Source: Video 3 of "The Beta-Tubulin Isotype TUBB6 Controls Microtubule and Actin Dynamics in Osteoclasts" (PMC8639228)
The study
The authors knock out Tubb6 by CRISPR/Cas9 in the mouse RAW264.7 cell line, turn the cells into osteoclasts (giant multinucleated bone-resorbing cells) with RANKL, and compare microtubules and actin in wild-type (WT) and knockout cells.

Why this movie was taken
It is the WT control of a pair; Video 4 is the Tubb6 knockout. WT cells come from the line that received the empty CRISPR vector. The live osteoclasts sit on glass at 37°C and express LifeAct-mCherry, which labels actin filaments (white here, single channel, one panel). The actin structure of interest is the podosome belt, a band of actin-rich adhesion structures (podosomes) at the osteoclast periphery. Spinning disk confocal, 40x objective, two images per minute; the printed clock (min:sec) runs from 00:00 to 06:30 over 14 frames. The frame is 90.5 µm (taken to be its width).

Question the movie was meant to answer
Over several minutes, how much does the actin signal of the podosome belt keep or change its position in a WT osteoclast?

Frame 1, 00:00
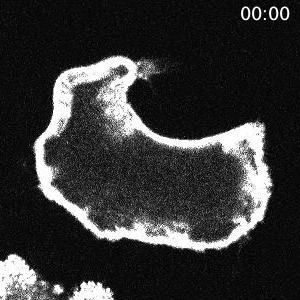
This is an osteoclast, a giant cell formed by fusion of RANKL-treated precursors, which resorbs bone inside a sealed, actin-bounded zone. On glass it builds a related structure, the podosome belt. Each podosome has a core of branched actin, nucleated by Arp2/3, surrounded by looser filaments and integrin-linked adhesion proteins. From other work, individual podosomes live only about 1–5 minutes (PMC3457939), so a belt can persist only if new ones assemble as old ones dissolve; where they assemble decides whether it stays put or moves. Depolymerising microtubules collapses the belt (PMC3457939), which is why losing a tubulin isotype such as TUBB6 might alter actin. This WT cell sets the baseline: how far does the belt shift over 6.5 minutes?

The cell, about 70 µm across, already has a mature, closed belt: LifeAct-mCherry forms a continuous peripheral band around an actin-poor interior. The belt is uneven, about 3 µm wide along the middle of the concave margin and parts of the convex side, 6 µm along the narrow arm and 9 µm at the opposite end, so sectors may already be in different states of assembly. The signal is saturated, so single podosomes cannot be resolved. The smooth concave margin is probably under tension. Fainter actin extends inward in the narrow arm and on part of the convex side, perhaps looser podosomes or belt being remodelled. One frame cannot tell which regions are stable.

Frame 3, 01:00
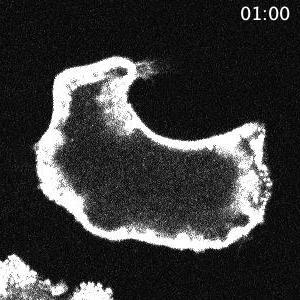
The osteoclast is remodelling its belt from the inside while its outline stays almost fixed. Along the blunt convex flank below the narrow arm, LifeAct-marked actin builds inward, first as separate patches by 00:30 and then as a continuous band, widening the belt from about 4 to 7 µm. New podosomes are probably assembling on the belt's inner side faster than older ones dissolve, although existing cores gaining actin would look similar.

At the opposite end, where the belt already reached about 9 µm into the cell, the outer rim loses actin and breaks into small dots, perhaps single podosomes or small clusters, while the inner actin persists. The rim is therefore probably disassembling first and leaving the inner part of the belt behind; no new inner band needs to have formed, and local lifting from the glass could also dim the rim. The cell edge does not retract there.

The middle of the concave margin barely changes, staying near 3 µm, consistent with a tensed edge. So even this WT belt keeps its overall position while some sectors remodel within a minute.

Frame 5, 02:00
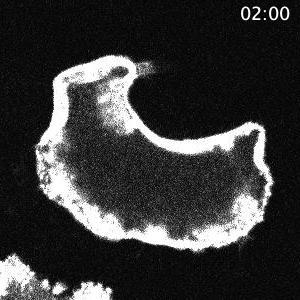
The osteoclast is passing zones of dense actin along its belt rather than moving the whole belt. At the end opposite the narrow arm, the inner actin dissolves from the concave side downward, leaving one patch joined to the convex belt by 02:00, while the dotted rim becomes a thin, continuous line about 2 µm wide. Dense actin has meanwhile built up on either side of the cleared end: the adjoining convex belt widens from about 3 to 7 µm, and the middle of the concave belt thickens from about 3 to 4 µm as the wide stretch near the corner narrows. The zone may be spreading outward in both directions and dissolving behind.

The blunt flank now does what that end did a minute earlier, its outer rim breaking up while dense actin lies further inward. Its thickened zone also spreads along the convex side, the front advancing roughly 18 µm in this minute into belt that was narrow at 01:00, toward the zone coming from the opposite end. Local podosome assembly followed by delayed disassembly would give such a sequence, perhaps through Arp2/3 activation and later inhibition, though changing adhesion could contribute. The cell outline holds.

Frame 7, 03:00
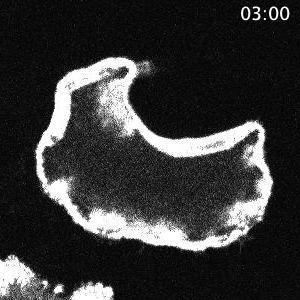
The osteoclast's blunt flank completes the cycle its opposite end went through earlier: the inner actin dissolves while a rim re-forms at the cell edge. Most of the upper flank clears by 02:30, leaving one inward patch, and by 03:00 the broken rim is a smooth line about 2 µm wide. Meanwhile, dense actin fills in farther along the convex side, where the belt had been narrow, so the active zone is travelling along the periphery. Successive podosomes probably assemble and dissolve in turn; whole podosomes need not slide.

The opposite end is already thickening again, its rim widening to nearly 5 µm while actin clears between the inner patch and the neighbouring convex rim. That hints at recurring cycles, perhaps because the actin machinery needs time to recover after each round.

The concave belt thickens to roughly 5–6 µm, almost all of it inward. By 03:00 a dim streak appears inside it, away from both its edges, so actin is starting to be lost within the belt just as it reaches its greatest width. Except for roughly 1 µm of retraction at the narrow arm's outer corner, the outline holds, so local turnover far exceeds displacement of the belt.

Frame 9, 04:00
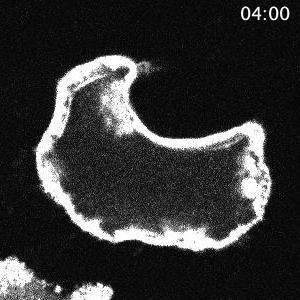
The osteoclast's concave belt now goes through a thicken-and-clear cycle like the rest of the periphery, though its outer edge stays closed and steady. At 03:30 the dim streak inside the thickened belt has lengthened into a gap, leaving a thin inner strip. By 04:00 most of that strip has dissolved and the belt is back to about 3 µm, with remnants near the opposite end. A similar gap opens along the narrow arm's outer flank. Probably actin assembles inward, the zone behind the front disassembles, and the front then stalls and dies.

The opposite end first fills in to about 9 µm at 03:30, then by 04:00 repeats its 01:00 state, with a dotted outer rim and dense inner clusters, while the blunt flank thickens again. Recurrence after roughly three minutes strengthens the case for cycling, perhaps from delayed inhibition of Arp2/3 or periodic contractility. On the convex side, dense actin clears nearer the blunt flank but persists farther along. The outer contour barely shifts, so the belt keeps its place despite the turnover.

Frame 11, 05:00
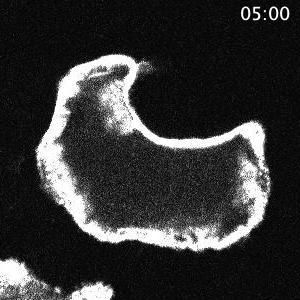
The osteoclast's blunt flank enters a second round of belt turnover, about three minutes after its first, matching the interval at the opposite end. By 04:30 LifeAct-marked actin has built inward there, and by 05:00 the dense band sits several micrometres inside a dim, frayed rim, as at 02:00. That faint rim still marks the cell edge, which has moved in by less than 1 µm, so podosomes are probably being lost there while others persist or assemble inward. Two rounds suggest a rhythm but cannot establish a fixed period.

Other sectors are at different phases. The opposite end's inner clusters become more diffuse as the adjoining convex rim thickens, while the convex side's dense stretch develops gaps. The concave belt has lost its last inner remnants and stays at about 3 µm.

Along the narrow arm, the inner strip dims at 04:30, and by 05:00 only its tipward part remains, bright again. At the arm's corner the gap has filled in, and below it the inner actin has dissolved, leaving a notched inner margin. Clearing is therefore not the only fate of such a gap, so my stall-and-die account does not fit every sector. The arm's inward actin patch persists, perhaps reflecting a slower-turning actin population.

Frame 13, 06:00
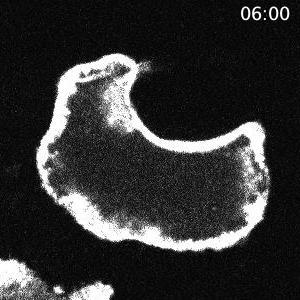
The osteoclast's blunt flank completes a second turnover cycle, repeating its 02:00–03:00 sequence three minutes later. The inner actin fragments from its middle by 05:30 and has nearly gone by 06:00, while the frayed rim re-forms as a continuous line 2–3 µm wide, within about 1 µm of the original cell edge. This return suggests that new podosomes assemble at a retained edge.

Dense actin again builds on the neighbouring convex side. The front of that zone advances roughly 17 µm along the belt in a minute, about as fast as in the first round, while the flank behind it clears. Even the fast-flowing actin of osteoclast fusion zones averages only about 3 µm/min, and belts show no consistent flow (PMC5550915), so successive assembly and loss explains this better than sliding podosomes. Farther along, the gapped stretch condenses to about 4–6 µm. At the opposite end, the inner band strengthens at 05:30, then becomes patchy.

The narrow arm's inner strip extends again, so its shortening was not the start of dissolution. The concave belt thickens slightly as its edge moves inward by under 1 µm. Belt position remains far steadier than its actin.

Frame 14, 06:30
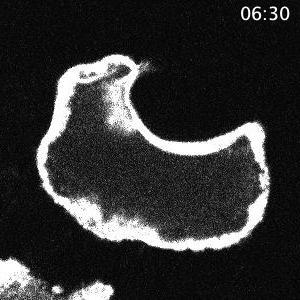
The osteoclast's opposite end completes its second turnover cycle. The inner actin band, still patchy at 06:00, is almost entirely gone within 30 seconds, while the broken rim re-forms along the old cell edge with only small gaps. Such rapid loss points to local disassembly rather than inward movement, since no displaced band appears deeper in the cell. This end took about one minute to go from dotted to closed rim in its first round but about two and a half in its second, so the three-minute recurrence I emphasised is not a fixed period.

The blunt flank clears its last inner remnants, leaving a smooth rim. On the neighbouring convex side, the dense zone becomes mottled and notched, perhaps starting to disassemble. The concave belt thickens inward by under 1 µm, and the narrow arm's inner patch persists.

Over 6.5 minutes, this WT belt largely keeps its position while podosome actin is repeatedly rebuilt at and just inside a nearly fixed edge.

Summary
An osteoclast on glass keeps a podosome belt by replacing its parts. Podosomes are short-lived, so the belt persists where assembly matches loss. This WT cell starts with a closed peripheral belt (00:00) and ends with one along nearly the same contour (06:30), but remodels it continuously in between. On the blunt flank, LifeAct-marked actin builds inward by 01:00, the outer rim breaks up by 02:00, and the inner band then dissolves while a thin rim re-forms by 03:00. The sequence repeats, with a frayed rim at 05:00 and a closed one at 06:00. The opposite end also goes through two rounds, out of phase, finishing at 06:30. In both rounds dense actin also travels from the blunt flank along the convex side, its front covering roughly 17–18 µm in a minute, and in the first round a second zone spreads toward it from the opposite end. The concave belt thickens until 03:00, splits internally and thins by 04:00, and thickens again late, without its rim breaking. Successive local assembly and disassembly probably explain this better than sliding podosomes, with delayed inhibition of Arp2/3 as one possible cause.

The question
The WT belt largely keeps its overall position, while its actin changes position substantially within it. Comparing 00:00 with 06:30, the outer contour holds to within about 1.3 µm everywhere (typically 0.4 µm), shifting most at the blunt flank; the narrow arm's corner moves by up to 2 µm in between. The inner boundary moves by several micrometres, and some rim stretches are temporarily lost (02:00 and 05:00 on the blunt flank, 04:00 and 05:00 at the opposite end) before returning to within about 1 µm of the same edge. About 70–75% of the area bright at the start is bright at the end, but only about half stays bright in every frame. In the paired Tubb6-knockout movie the same measures are about 50% and 10%, and stretches of belt open, so this one WT cell holds its belt much better than that one knockout cell. Saturation hides single podosomes and intensity changes, and a role for TUBB6 needs measurements across many cells.

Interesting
1. Actin remodelling recurs after roughly three minutes and spreads along the belt at similar speed in both rounds, as in an excitable system with a recovery phase. I am confident that it recurs, but not that it has a fixed period, since only two rounds are visible. Podosome clusters in dendritic cells show wave-like oscillations with periods of several minutes, modelled from actin polymerisation, myosin contraction and actin diffusion (PMC10202956), so contractility is as plausible as Arp2/3 inhibition. Longer, unsaturated imaging with an Arp2/3 marker and acute CK-666 or myosin inhibition could test this.

2. The concave belt thickens and thins while its outer rim stays closed, unlike the blunt flank and opposite end. Edge curvature or tension may protect rim podosomes. I am moderately sure of the difference, but the cause is a guess. Micropatterned adhesive shapes or laser cuts of the edge would test it.

3. The actin patch inside the narrow arm, beside the concave edge, persists throughout. It could be slower-turning actin or, equally, a non-podosomal network or thicker cell region. Its persistence is clear, its identity is not. FRAP, z-stacks and vinculin or cortactin labelling would distinguish these.

